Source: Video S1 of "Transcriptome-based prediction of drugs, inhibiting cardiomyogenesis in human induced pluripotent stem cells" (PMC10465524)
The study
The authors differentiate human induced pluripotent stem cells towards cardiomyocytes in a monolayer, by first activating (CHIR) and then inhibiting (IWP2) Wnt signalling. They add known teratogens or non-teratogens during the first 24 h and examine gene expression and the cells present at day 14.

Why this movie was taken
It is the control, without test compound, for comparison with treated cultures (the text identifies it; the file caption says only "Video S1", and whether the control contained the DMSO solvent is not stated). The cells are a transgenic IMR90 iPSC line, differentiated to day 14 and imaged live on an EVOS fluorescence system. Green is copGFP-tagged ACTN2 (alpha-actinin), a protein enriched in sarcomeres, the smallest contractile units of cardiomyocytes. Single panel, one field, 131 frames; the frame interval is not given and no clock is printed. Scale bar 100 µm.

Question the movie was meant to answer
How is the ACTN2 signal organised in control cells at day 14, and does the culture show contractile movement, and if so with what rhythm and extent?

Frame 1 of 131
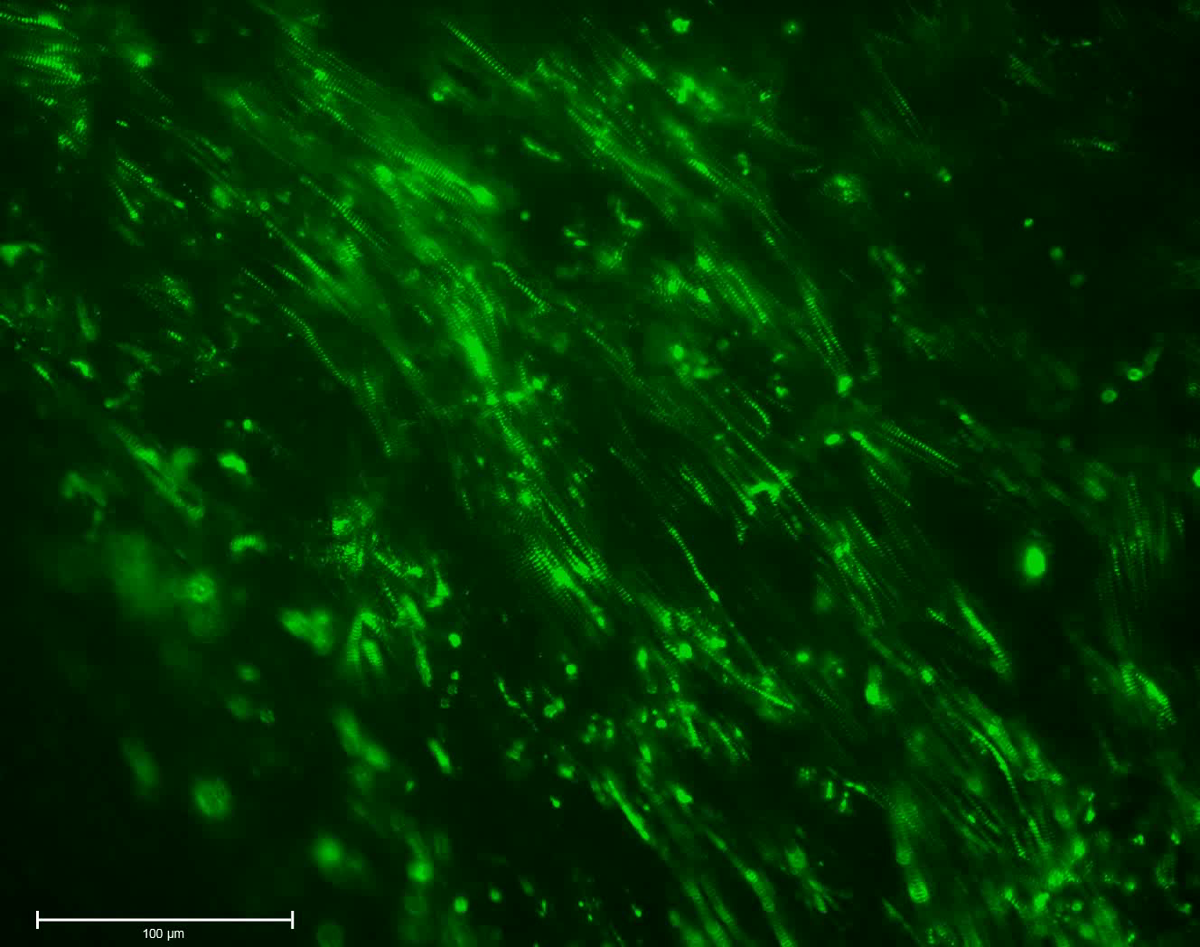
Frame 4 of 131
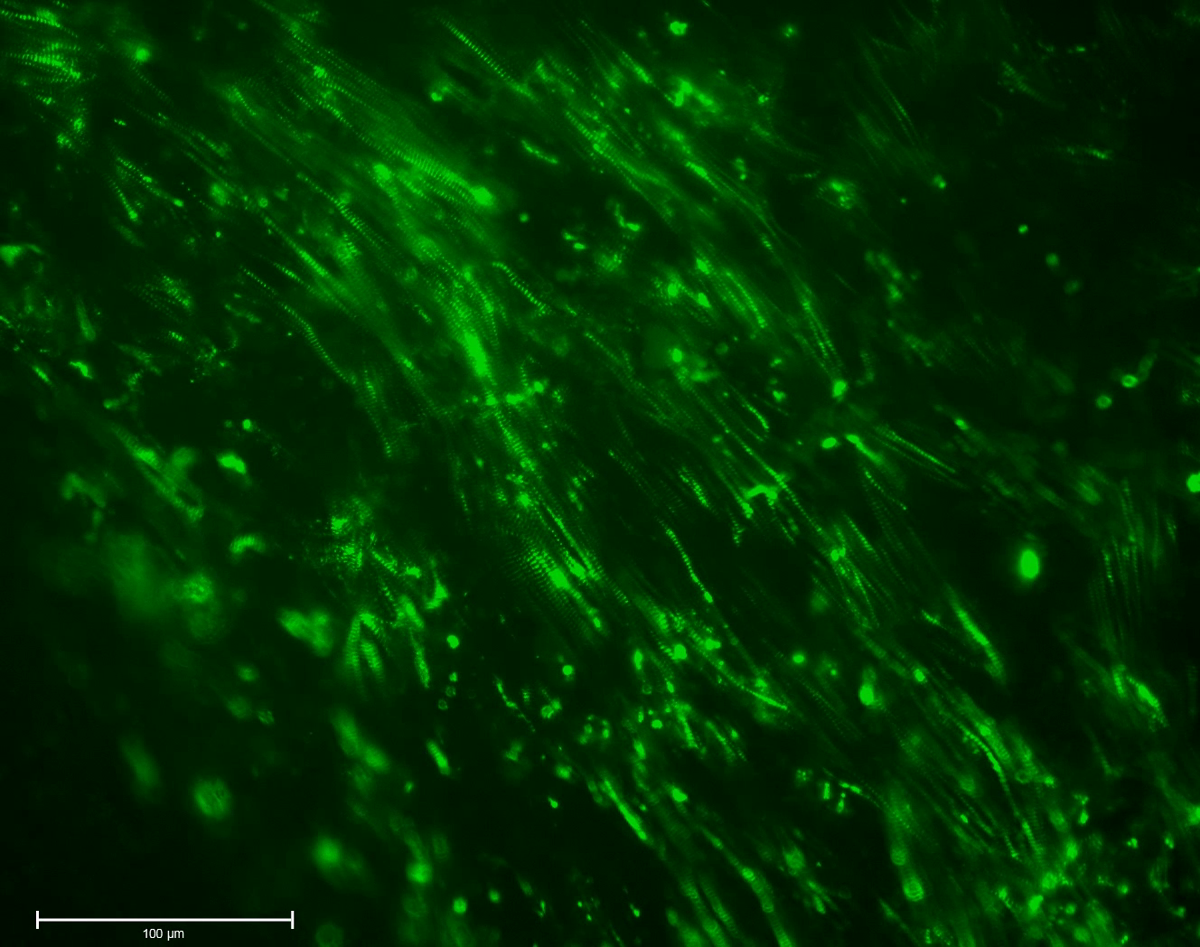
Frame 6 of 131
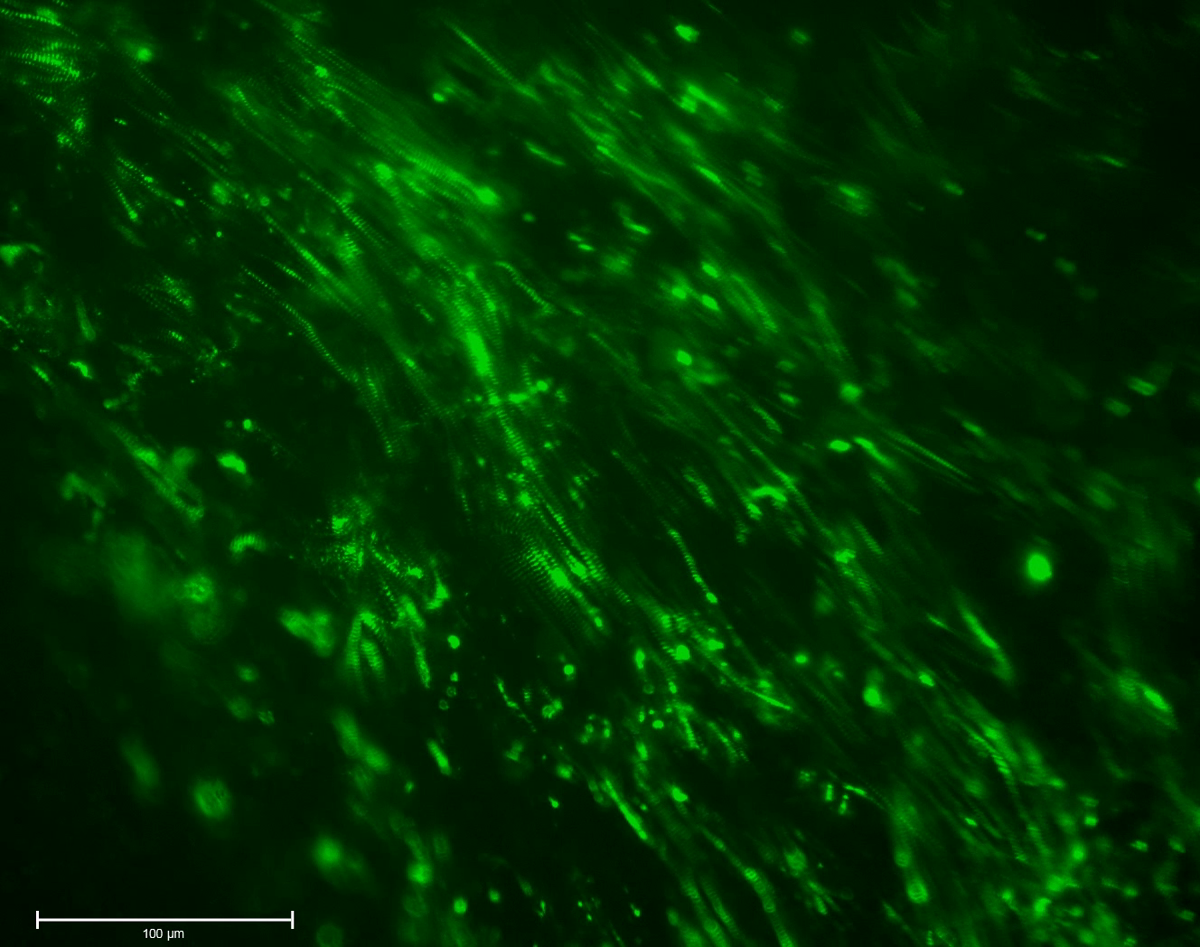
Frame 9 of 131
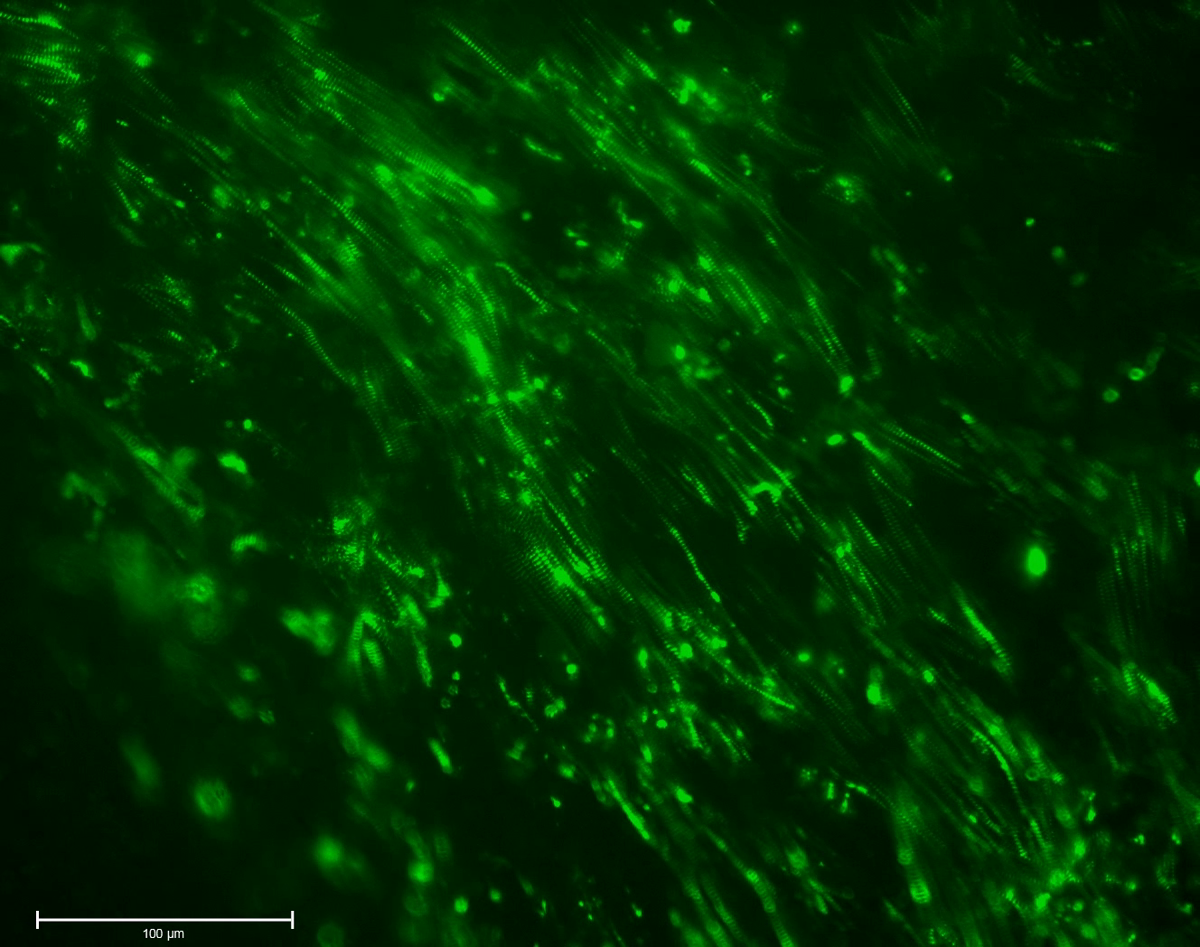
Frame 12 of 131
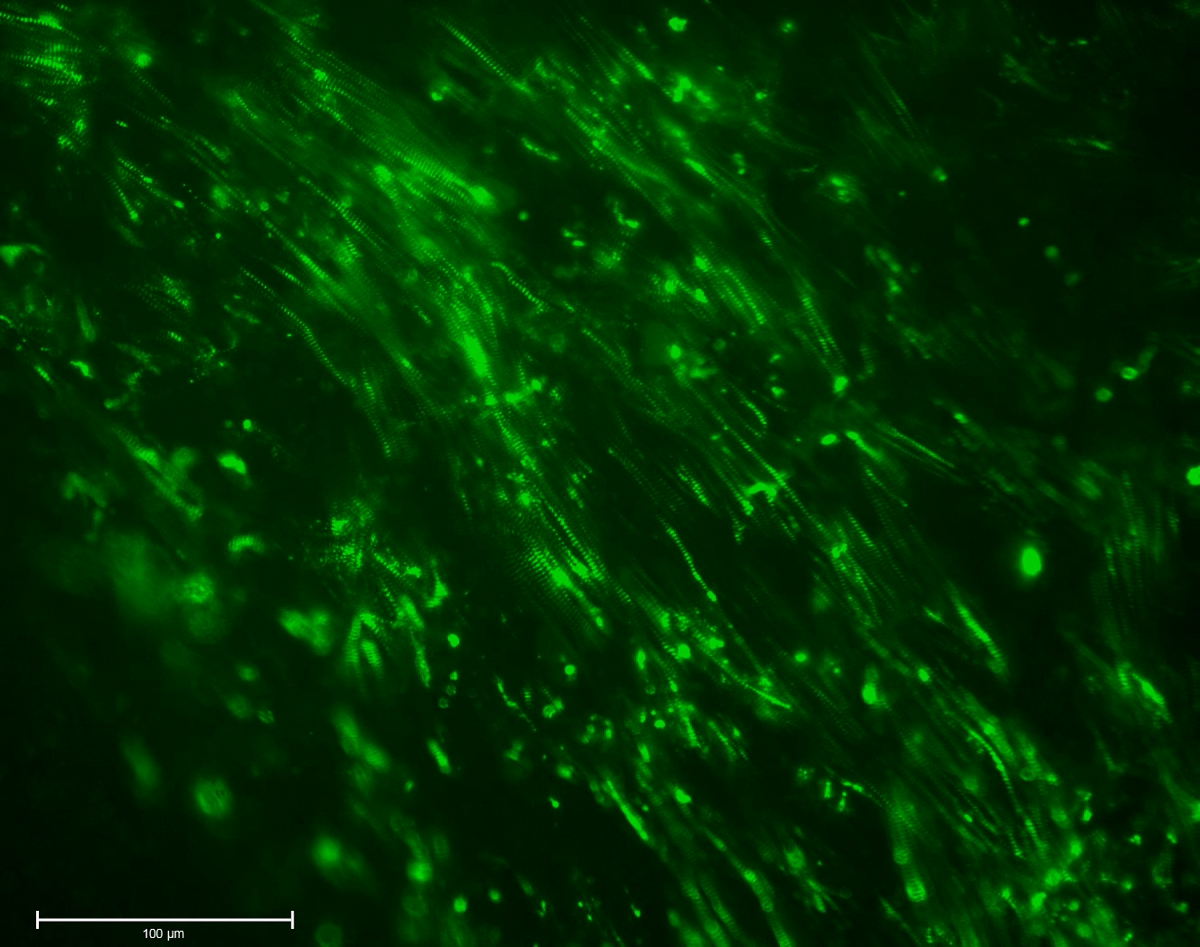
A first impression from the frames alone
Each beat contains two pulls in different directions, locked at about 0.4 of the cycle, so the cells travel round a loop. Cardiomyocytes on the mobile side go from rest to an inward extreme, slide obliquely, jump to an outward extreme four to five frames later, then recoil. In the beats sampled they go round the loop in the same sense, and the kymograph repeats the same waveform for about twelve beats. A single contraction with elastic recoil should roughly retrace its path and should not overshoot rest by about 5 µm. In other iPSC-cardiomyocyte monolayers conduction is far too fast for a lag of this share of a beat across one field. Inference: two contracting groups, the second probably beyond the field, are driven by one pacemaker through a very slow or long path, or are weakly coupled oscillators locked 1:1. Two less usual options deserve a test: the inward pull stretches the outer group and triggers it mechanically, or the second pull is a regular aftercontraction. Whether the lag is ordinary or remarkable in real time cannot be judged without the frame interval.

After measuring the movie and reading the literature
Heart-cell sheet loops through every beat
In one film of lab-grown heart cells, each beat pulls the sheet one way and then throws it the other way past its resting place; unequal contraction of neighbouring patches is enough to explain this, but a late second activation was not ruled out.

The cells do travel round a loop. In this one field each beat lasts 11.23 frames. The right side is pulled 3.1 µm inward, drifts back, is thrown 4.3 µm outward and recoils; the extremes are 4.58 ± 0.10 frames apart, 0.41 of the beat, in 10 of 10 beats. Of 116 strongly moving patches, 111 circulate in the same sense, and 117 of 117 pass rest on both sides, or 111 of 117 if another rest point is chosen. Anchored cells barely move, so the stage is still.

The cause is not settled. The decisive tests, calcium or voltage over a wider field and pacing, cannot be run here. What can be tested is the first reader's premise that one contraction must retrace its path and cannot overshoot. It fails as a rule: Video S2 has one movement epoch and a long rest in every beat, yet 96 of 133 patches go past rest both ways, although by only about 0.6 µm.

I favour, at about 55%, one contraction epoch in which neighbours of unequal strength or duration take turns winning. On average the right of the field stays shortened through both pulls, by 1.55%, 1.87% and then 0.79% (bootstrap interval for the last 0.43 to 1.15%), while the middle shortens first and is then stretched by 1.6%.

Several measurements go against this. Patch by patch, only 28 of 52 neighbourhoods in that region stay short throughout, and 31 of 111 in the moving half shorten and are then stretched. In S2, 121 of 176 neighbourhoods fit no clear class. A toy chain with common onset gives the reversal and fast outward snap, but late onset does so equally well, and neither keeps the right side short. The outward throw is the fastest event, as a fresh activation would be. A late second group therefore keeps about 30%.

The source paper reports synchronous beating at 65 per minute and plots rates and durations only. PMC9299844, which I opened, shows beat-constant, multi-peaked contraction on rigid plastic with similar action potentials and explains it by unequal neighbours. What remains new is a directed closed path with overshoot, in a single field.

A practical point: Figure 6A, labelled DMSO control, is by eye the field of Video S2, which the text assigns to buspirone. Video S1 may not be the control, and 65 beats per minute may not set its clock.

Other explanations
(1) A second group activated late (about 0.4-0.5 of a cycle) by a slow or long path, or coupled oscillators locked 1:1: about 30%. For: fastest phase is outward; lag constant in 10 of 10 beats; delayed-onset chains reproduce reversal and overshoot. Against: S2 shows overshoot within one epoch; right-box regional strain never recovers between pulls; the outward event shifts by only about 0.03 of a cycle across the field, although off-field delay is invisible. (2) Second contraction triggered by stretch: about 5%; no direct test, and a fixed lag does not distinguish it. (3) Regular aftercontraction of the same cells: about 4%; the second pull is opposite and larger, but 31 of 111 neighbourhoods do lengthen in between. (4) Inertia or ringing: <1%, overdamped at this scale (established knowledge). (5) Drift, focus, splice: <1%. (6) Undersampling distorting the waveform: about 4%; folding fills the phase smoothly.

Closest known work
Nearest: PMC9299844 (opened; not read in full). hiPSC-cardiomyocyte monolayers on rigid plastic show multi-peaked contraction, constant beat to beat, varying over about 100 µm, with similar action potentials; 54 ± 15% of squares single-peaked at baseline, 86% after detachment. A chain model explains it by cells of unequal calcium stretching one another. Same: two-phase motion in each beat, tug-of-war. Different and left as new here: the motion is resolved as a closed directed path with micrometre overshoot past rest and one dominant circulation sense, in one field; they used a scalar measure in the passages read. PMC7511828 (opened): motion vectors with field potential in hiPSC-cardiomyocyte sheets; no locked opposite pull or loop in passages read. PMC9031802 (opened): same ACTN2-copGFP line and software, 50 fps, velocities only. PMC10716988 (abstract only): early shortening then rebound stretch in dyssynchronous ventricles. PMC8313529 (abstract only): mechanical communication between beating aggregates.

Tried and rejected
Toy chain as a discriminating test: failed, because common and delayed onset both give reversal and overshoot, and none reproduces the persistently shortened right side. A source lying wholly off-field gave only a small overshoot in both versions. 'The right field stays shortened through both pulls' as a universal claim: narrowed to the regional average, 28 of 52 neighbourhoods. Unmixing into two non-negative sources: degenerate, trajectory spans 183° about rest. Sarcomere spacing at 25 sites: median +1 to +2% around the outward phase with single sites moving in opposite senses; too sparse to locate sources. Drift, splice and bleaching. Searches for a published loop in cardiomyocyte sheets gave nothing closer.

